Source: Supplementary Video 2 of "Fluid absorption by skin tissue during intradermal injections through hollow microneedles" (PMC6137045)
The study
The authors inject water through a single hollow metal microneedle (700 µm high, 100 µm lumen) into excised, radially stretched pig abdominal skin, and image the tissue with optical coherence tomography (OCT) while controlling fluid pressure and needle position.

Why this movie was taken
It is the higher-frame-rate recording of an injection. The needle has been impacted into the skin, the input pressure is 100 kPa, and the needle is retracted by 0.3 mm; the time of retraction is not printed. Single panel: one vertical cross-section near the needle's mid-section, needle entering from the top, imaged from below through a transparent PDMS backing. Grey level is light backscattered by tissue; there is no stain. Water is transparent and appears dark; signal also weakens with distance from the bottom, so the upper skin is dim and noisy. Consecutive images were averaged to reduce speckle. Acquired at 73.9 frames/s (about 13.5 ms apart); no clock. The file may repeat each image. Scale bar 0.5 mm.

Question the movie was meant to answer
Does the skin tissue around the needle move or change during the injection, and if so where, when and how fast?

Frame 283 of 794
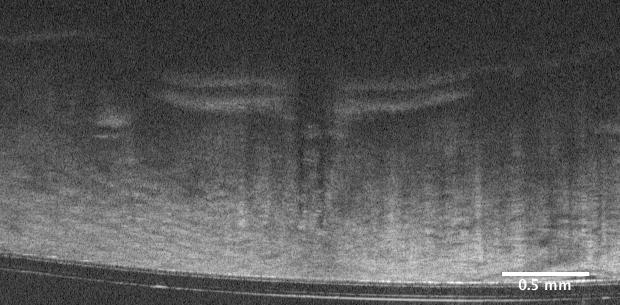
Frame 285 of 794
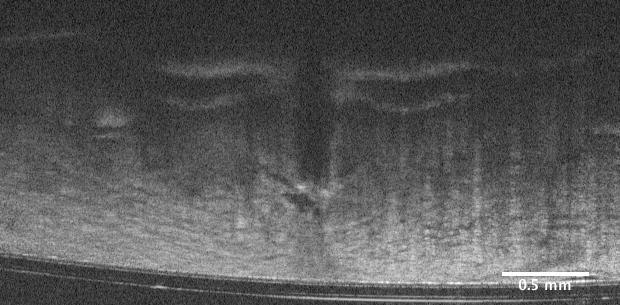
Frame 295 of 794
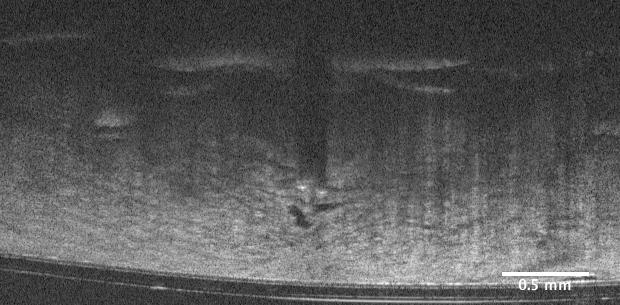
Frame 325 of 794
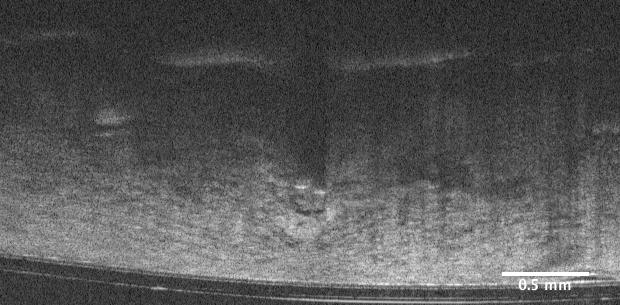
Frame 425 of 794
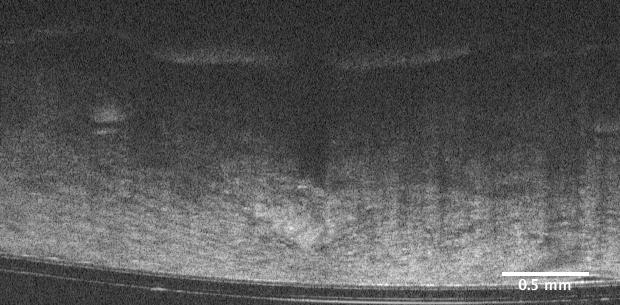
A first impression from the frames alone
Clefts open, close and reopen at different places within a fraction of a second. A cleft under the tip at frame 285 has been replaced by a deeper pocket and an opposite slanting cleft by frame 295, then by a thin cup at 317-325 that later disappears. The deeper openings enlarge after the needle stops, which simple withdrawal suction does not explain. The dermis may admit water through short-lived cracks that relieve pressure and reseal as water moves into the matrix. Fluid moving out of the section is an alternative.

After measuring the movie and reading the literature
Injected water opens brief, shifting slits in skin
In two filmed injections into pig skin, dark, probably water-filled slits appeared below a needle just after it was pulled back, and six of the seven that were followed disappeared from view while one lasted to the end; what opens and closes them has not been tested.

What is missing comes first: no zero-pressure retraction, volume imaging or frame-matched pressure is available, so the cause of these slits is untested.

What is seen is clear enough. In Inj2, followed at every frame in the slowed file, a cleft lies against the tip at main frame 285 and has gone by 289. A deeper pocket appears at 288, after the needle has settled, enlarges within about 54 ms, holds a plateau to 299 and falls below threshold by 331. A cleft to the right opens at 290 and fades after about 303. Distant tissue shows nothing comparable. The first cleft rests mainly on direct views, because strict segmentation finds only fragments no larger than needle-edge shadows. The cup at 317-325 is the pocket thinning, not a reopening. The pocket lies under the needle, in space it had just left; only the right cleft is clearly off it.

Inj1 repeats the handover: an upper slit steady from about 0.4 s, a deeper one from about 1.4-1.6 s. Its far-right, upper and left slits vanish, but the deeper one remains at about 55 s. Across both injections, 6 of 7 followed slits vanish and 1 persists.

How they open and close is inference. Early in Inj2, tissue above the future pocket moves up and tissue below moves down, which suits water parting the walls. But those matches are weak, have no null, and mostly precede the detected pocket, so recoil of the vacated track remains a serious rival. Closure is better measured, in this one pocket: the tissue beneath thickens from about 0.08-0.10 to 0.20 mm and brightens as floor and roof converge. Water entering the matrix would do this, but the water is not seen. Loss of texture at retraction leaves open that the first cleft left the plane.

The source prints this sequence in Fig. 3c and the lasting Inj1 slit in Fig. 3b, says dark means water and stresses expansion without one large cavity; in the parts read it does not describe the succession. Figs 5, 6 and S9 were not opened. There is no conflict: a sphere of the pocket's cross-section would hold about 0.3 nL (my inference), against tenths of a microlitre injected on average in the first second. Fluid-driven micro-delamination is reported in aorta (PMC13308357, abstract only). This is a new case of a known kind, with mechanism open.

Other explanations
(a) Void left by the withdrawn needle, filling by elastic recoil, about 24%. For: the pocket lies at depths the needle had occupied; the paper mentions lumen tissue and a possible ring crack at insertion; part of the early wall motion could be relaxation. Against: the pocket appears after the needle settles; the right cleft lies outside the track; the Inj1 deeper slit opens about 1.4 s after retraction.

(b) Pockets moving through the imaging plane, about 7% for the whole sequence, about 25% for the first cleft alone. For: one plane, and nearly all texture decorrelates just after retraction. Against: from Video 4 frame 21 the patches correlate at 0.87-0.98 with little shift, and the walls converge continuously.

(c) Withdrawal suction as sole cause, about 4%. May help the first cleft; does not explain slits opening after the needle has settled.

(d) Gas bubbles, about 4%. Water was degassed; not tested in the pixels.

(e) Averaging, speckle or shadow artefact, about 1%. Light comes from below, and distant windows reach at most 2 px.

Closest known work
PMC6137045 (the only paper opened; the source): same recordings. It shows the dark spots, defines dark as water, reports local swelling and denies one large cavity. Left as new: the frame-by-frame account of slits opening in succession, handing over to deeper ones and mostly vanishing.
PMC13308357 (abstract only): fluid injected into pig aorta gives stepwise pressure drops read as progressive micro-delaminations. Same kind of fluid-opened split; different tissue, inferred from pressure, no closure mentioned in the abstract.
PMC4002424 (abstract only): needle-track holes and backflow in brain; bears on rival (a).
Five searches found no report of transient slits imaged during intradermal injection, within open PubMed Central titles and abstracts only.

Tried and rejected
Frame repetition or blending: averaging is two frames. Noise: distant windows at most 2 px. Cup as a separate reopening: rejected. General resealing: rejected, 1 of 7 slits persists. Continued pocket growth for 0.13 s: withdrawn; after about 54 ms it is a plateau. Speed of the long right-hand line: too faint to measure. The Inj1 control window failed because it catches the dark PDMS below the skin, so Inj1 has no valid pixel control.

